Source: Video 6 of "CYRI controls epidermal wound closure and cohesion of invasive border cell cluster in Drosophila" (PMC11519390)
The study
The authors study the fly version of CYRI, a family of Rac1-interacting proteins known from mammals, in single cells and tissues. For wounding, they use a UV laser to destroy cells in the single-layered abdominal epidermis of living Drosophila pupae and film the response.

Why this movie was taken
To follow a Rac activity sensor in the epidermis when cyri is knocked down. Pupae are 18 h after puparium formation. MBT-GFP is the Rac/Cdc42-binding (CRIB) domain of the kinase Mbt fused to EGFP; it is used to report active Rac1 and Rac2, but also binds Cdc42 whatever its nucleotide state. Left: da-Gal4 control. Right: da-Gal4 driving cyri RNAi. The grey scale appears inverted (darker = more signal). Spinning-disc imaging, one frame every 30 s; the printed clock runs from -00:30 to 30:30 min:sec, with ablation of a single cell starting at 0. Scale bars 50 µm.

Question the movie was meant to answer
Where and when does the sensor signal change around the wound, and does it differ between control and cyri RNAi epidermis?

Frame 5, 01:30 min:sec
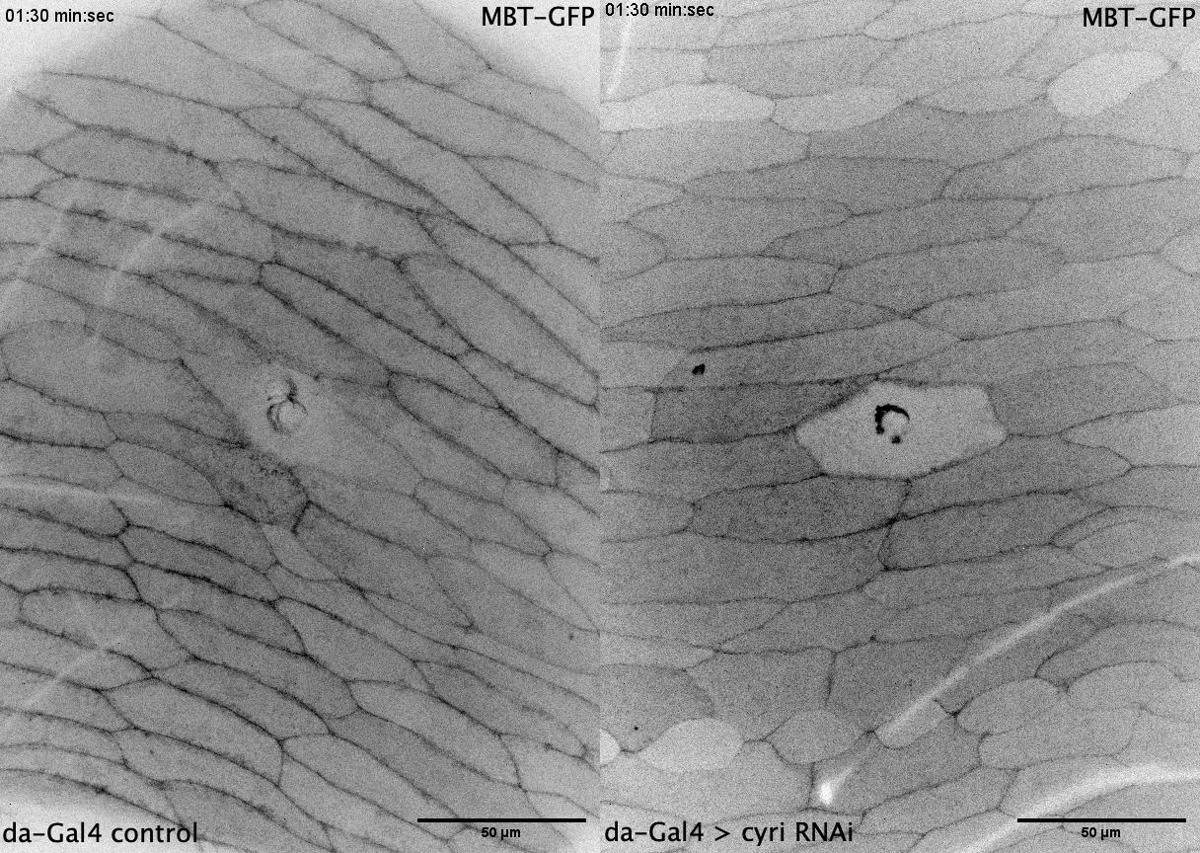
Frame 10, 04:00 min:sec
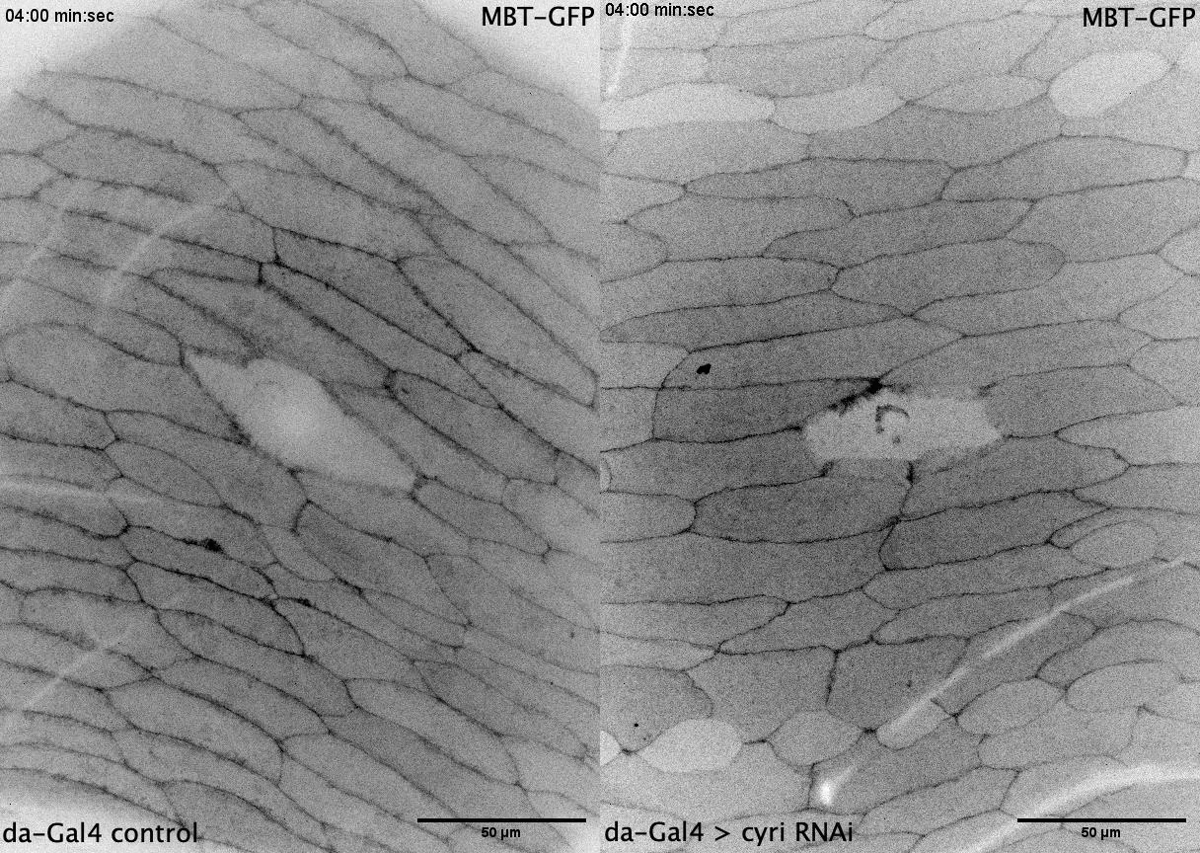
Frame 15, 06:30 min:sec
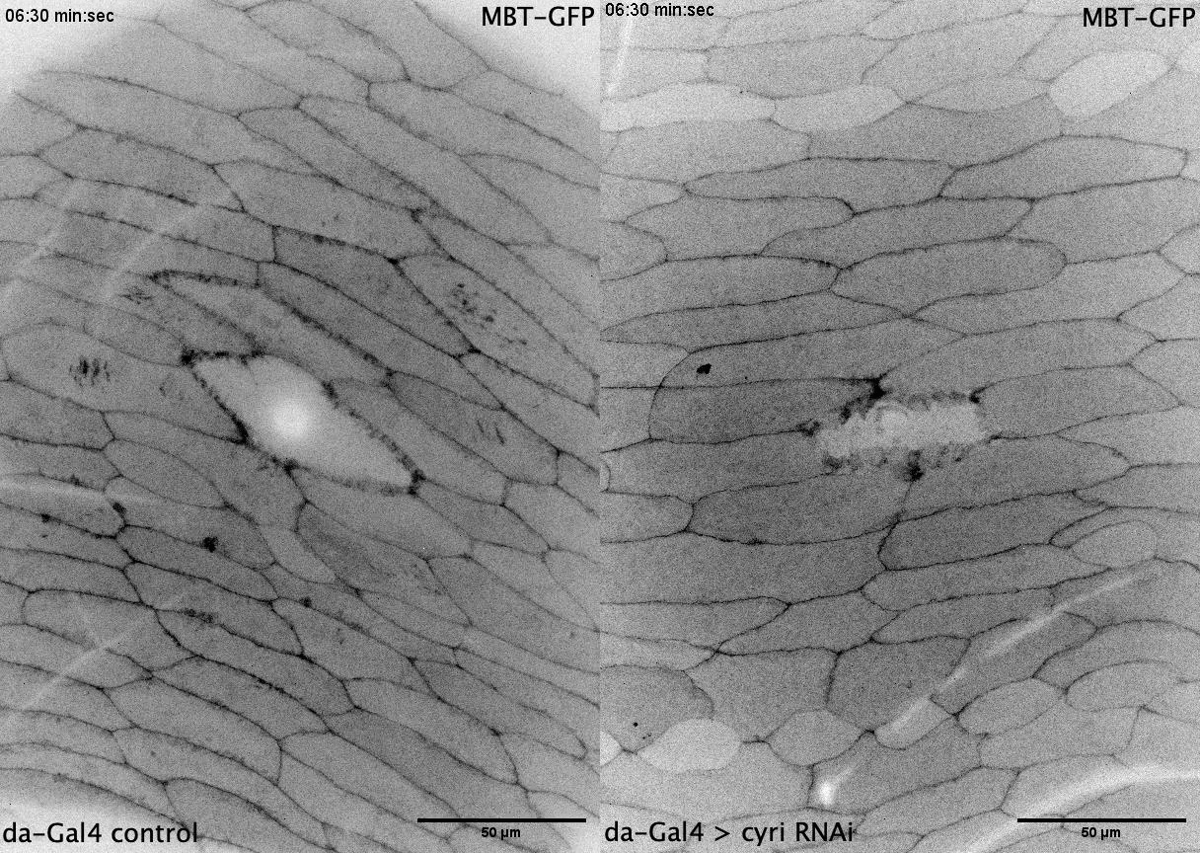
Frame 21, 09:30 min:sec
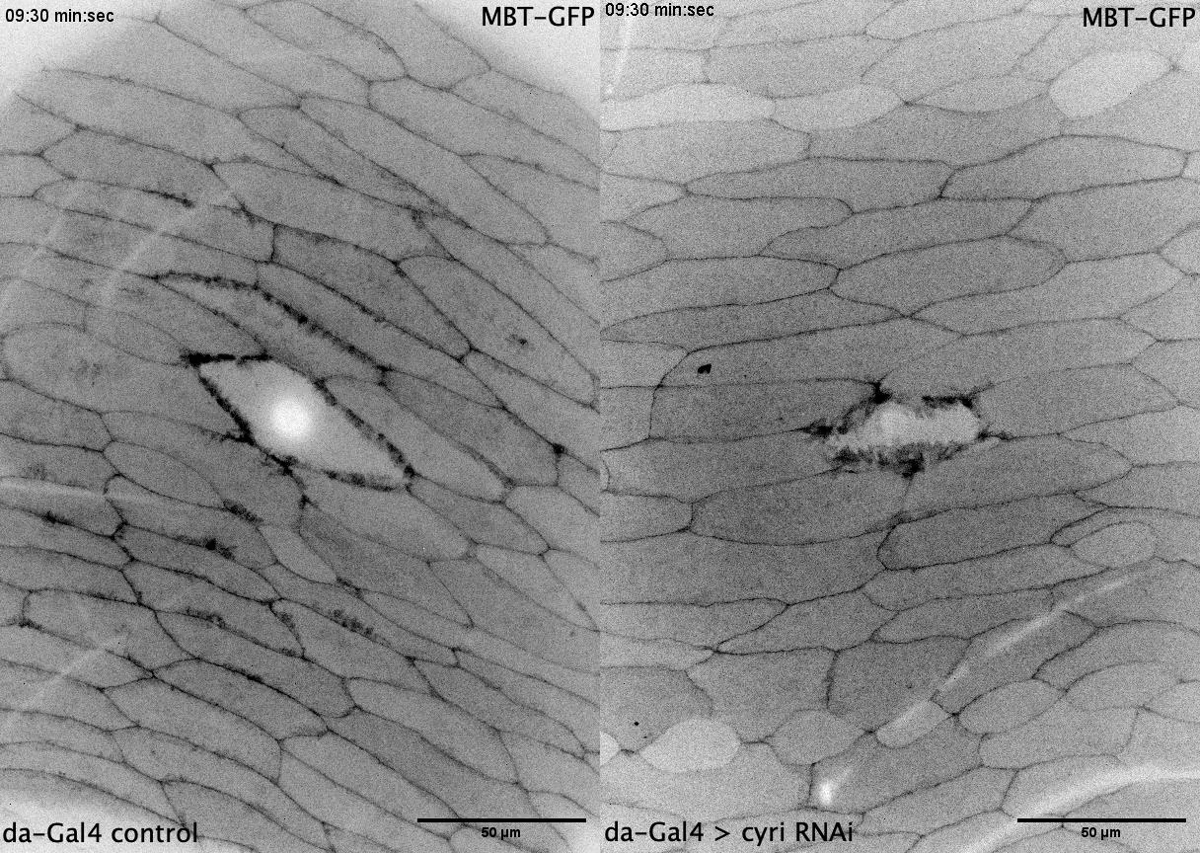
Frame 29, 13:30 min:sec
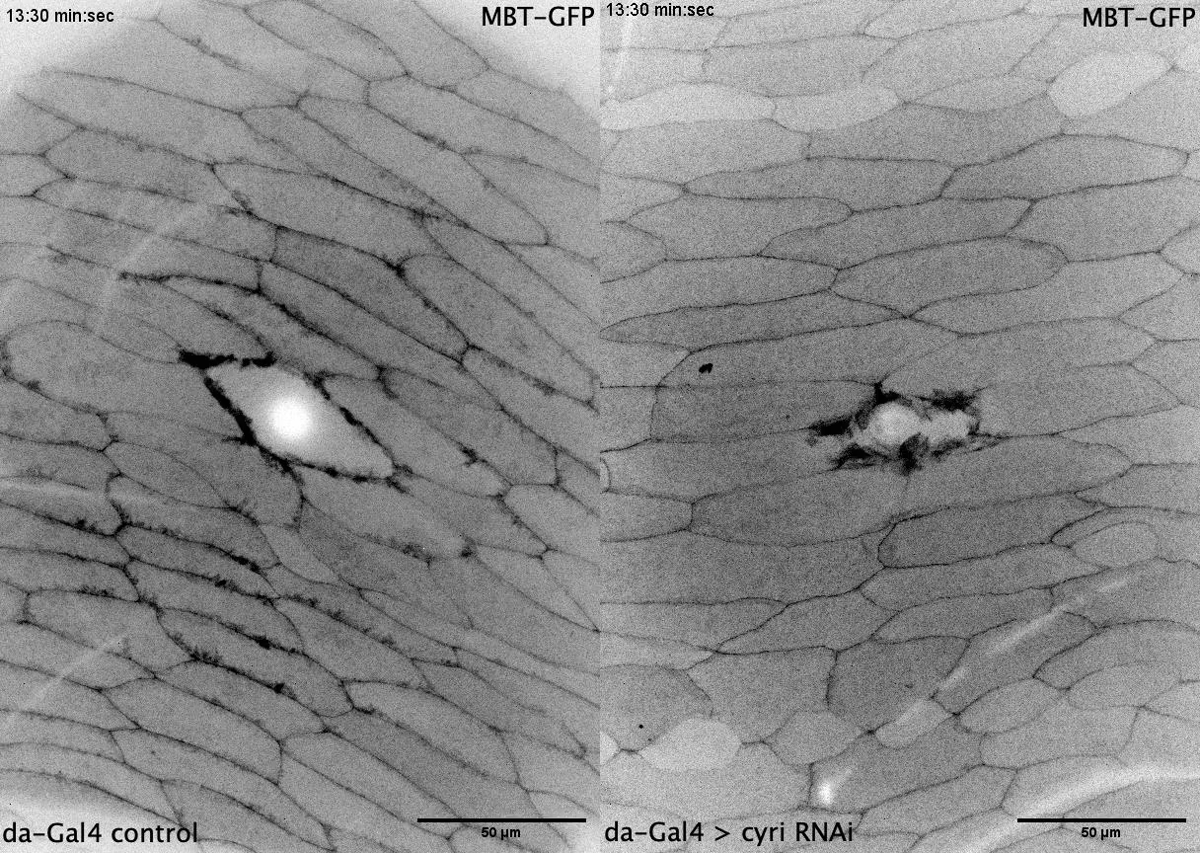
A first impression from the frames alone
Sensor recruitment at the wound is broader and longer-lasting in the knockdown. Seen: both margins recruit MBT-GFP within minutes. The control keeps a narrow rim that levels off and then falls slightly. The knockdown builds a broad, dense mass over the dead cell that keeps gaining signal late (the notes estimate about 1.8 times the control at the end). Known: mammalian CYRI binds active Rac1 and opposes its signalling to WAVE. Inference: without CYRI, Rac output at the free edge may not be damped in time or confined in width. Overlapping membranes, Cdc42 binding, expression level and one animal per genotype are alternatives.

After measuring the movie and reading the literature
Without CYRI, wound-edge Rac sensor keeps building up
In one filmed wound per genotype, a Rac sensor at a fly skin wound peaks and fades in the control but keeps building up over the dead cell when the CYRI protein is reduced; the broader, brighter signal is already the authors' result, and only 1 of 4 other CYRI-deficient wounds in their movies kept its label longer than its comparison wound.

The tests that would decide this, a membrane-marker ratio and matched sensor wounds over time, cannot be run: there is one MBT-GFP movie, one wound per genotype. Tests with other labels went mostly against persistence.

When one epidermal cell is killed, its neighbours push thin actin sheets over the gap, then contract. In wild type the sheets are largest at 5-10 min and then shrink. CYRI binds active Rac and opposes its signal to the WAVE complex. Does its loss make a Rac sensor at the wound broader and longer lasting?

In this pair, yes. The dead cells were of similar area. The control margin peaks at about 18.5 min and ends at 76% of its peak; the knockdown is highest at the last frame, with 2.25 times the control signal. This held in 24 of 24 combinations of threshold, margin and smoothing (1.8-4.5 times), and after correcting for later lysis in the control. Background drift and repeated frames do not explain it. At 10 min there is no clear excess. At the end the difference is mainly area (1.9-fold); bright-pixel intensity is 1.13-fold higher, though clipping hides some knockdown signal.

The cause is untested. The simplest reading is that larger lamellipodia cover and pile up on the dead cell: 7% of the area stays pale, against 57% in the control. But a larger unlabelled body fills the control wound and may block protrusion, and the sensor binds Cdc42 in either state. Away from the wound the control, not the knockdown, has more junctional sensor, even before wounding.

Persistence appears in 1 of 4 other CYRI-loss wounds. In the rescue movie the mutant keeps 0.93 of its Lifeact peak at 30 min and wild-type rescue 0.63, but the Rac-binding-dead rescue keeps only 0.68. Abi-GFP is still highest at the end in both genotypes. Two mutant Lifeact wounds keep 0.82 and 0.90 against 0.98 in wild type, and delta11 is broader than wild type only at 10 min. Fig. S3C,D also shows a mutant wound fading earlier. These report actin or WAVE complex, not Rac.

The source paper states that the sensor marks enlarged protrusions in the knockdown, plots higher mean and maximum intensity (n=10 each), and prints what appear to be these wounds at 30 min. Its lamellipodial time course stops at 20 min; I found no sensor decay curve. The nearest precedent for duration is in mammalian cells, where actin on macropinocytic cups lasts about 212 s without CYRI-A and 92 s with it.

Verdict: real in this pair and mostly published; the timing is an unreplicated, weak lead.

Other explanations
1. CYRI normally ends Rac activity in time (first reader). For: control declines and RNAi does not in 24 of 24 settings, one wound each; precedent in macropinocytic cups; V5 mutant vs wild-type rescue. Against: 2 V4 mutant wounds lose Lifeact sooner than WT; Rac-binding-dead rescue falls like wild-type rescue; Abi-GFP shows no difference; Fig. S3C,D mutant wound fades earlier. About 0.15 as a genotype effect on duration.
2. Individual wound differences: later control lysis, larger body in the control wound perhaps blocking protrusion. For: checks. Against: intensity and lamellipodial area differ in the authors' replicates. About 0.5 as a contributor to the control's decline.
3. Sensor competition: CYRI and the CRIB probe both bind active Rac, so CYRI loss may free Rac for the probe without more Rac-GTP. Inference; untested. A uniform tissue-wide gain is disfavoured by lower distant junctions in RNAi. About 0.2 as contributor.
4. Cdc42: the sensor binds it strongly in either nucleotide state (Fig. S2). Not excluded. About 0.15.
5. Bleaching, gain, repeated frames: not the main cause.

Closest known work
Nearest: PMC11519390 (source, opened): same broader, brighter sensor and larger lamellipodia on CYRI loss; what is left is only the sensor time course to 30 min in one pair.
PMC8236918 (opened; CYRI-A in macropinocytosis): cups positive for CYRI-A have actin for about 92 s, negative ones about 212 s; CYRI-A rise precedes the RAC1 drop; model that CYRI dampens RAC1 activity. Same idea of limiting duration; differs in mammalian cells, cups, seconds rather than tens of minutes.
PMC10212538 (opened; review): CYRI loss blocks cup resolution; feedback dampening hypothesised; models unproven.
PMC9076686 (opened; same wound model): wild-type lamellipodia peak at 5-10 min then decline, so the control's decline is ordinary; CYRI not studied in the passages read.
PMC6682259, PMC7955166, PMC12718634: abstracts only, in search results.

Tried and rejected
- Rectangular boxes: included dark neighbouring junctions in the control and shrank the end ratio to 1.27; replaced by cell polygons.
- Automatic masks: V7 control and V5 rescue were wrong (15567 and 296 µm²) and the last panel failed; redone with hand polygons. V4 values still rest on automatic masks of plausible size, with asterisk pixels removed.
- My first draft counted V4 as a plain repeat of the broader margin; on rechecking a check, delta11 is larger than WT only at 10 min. Narrowed.
- RNAi sensor higher everywhere: rejected, distant junctions are lower.
- Knockdown stronger throughout: rejected, no clear excess at 10 min.
- Late control lysis as sole cause: rejected, alignment keeps 1.7-4.2x.

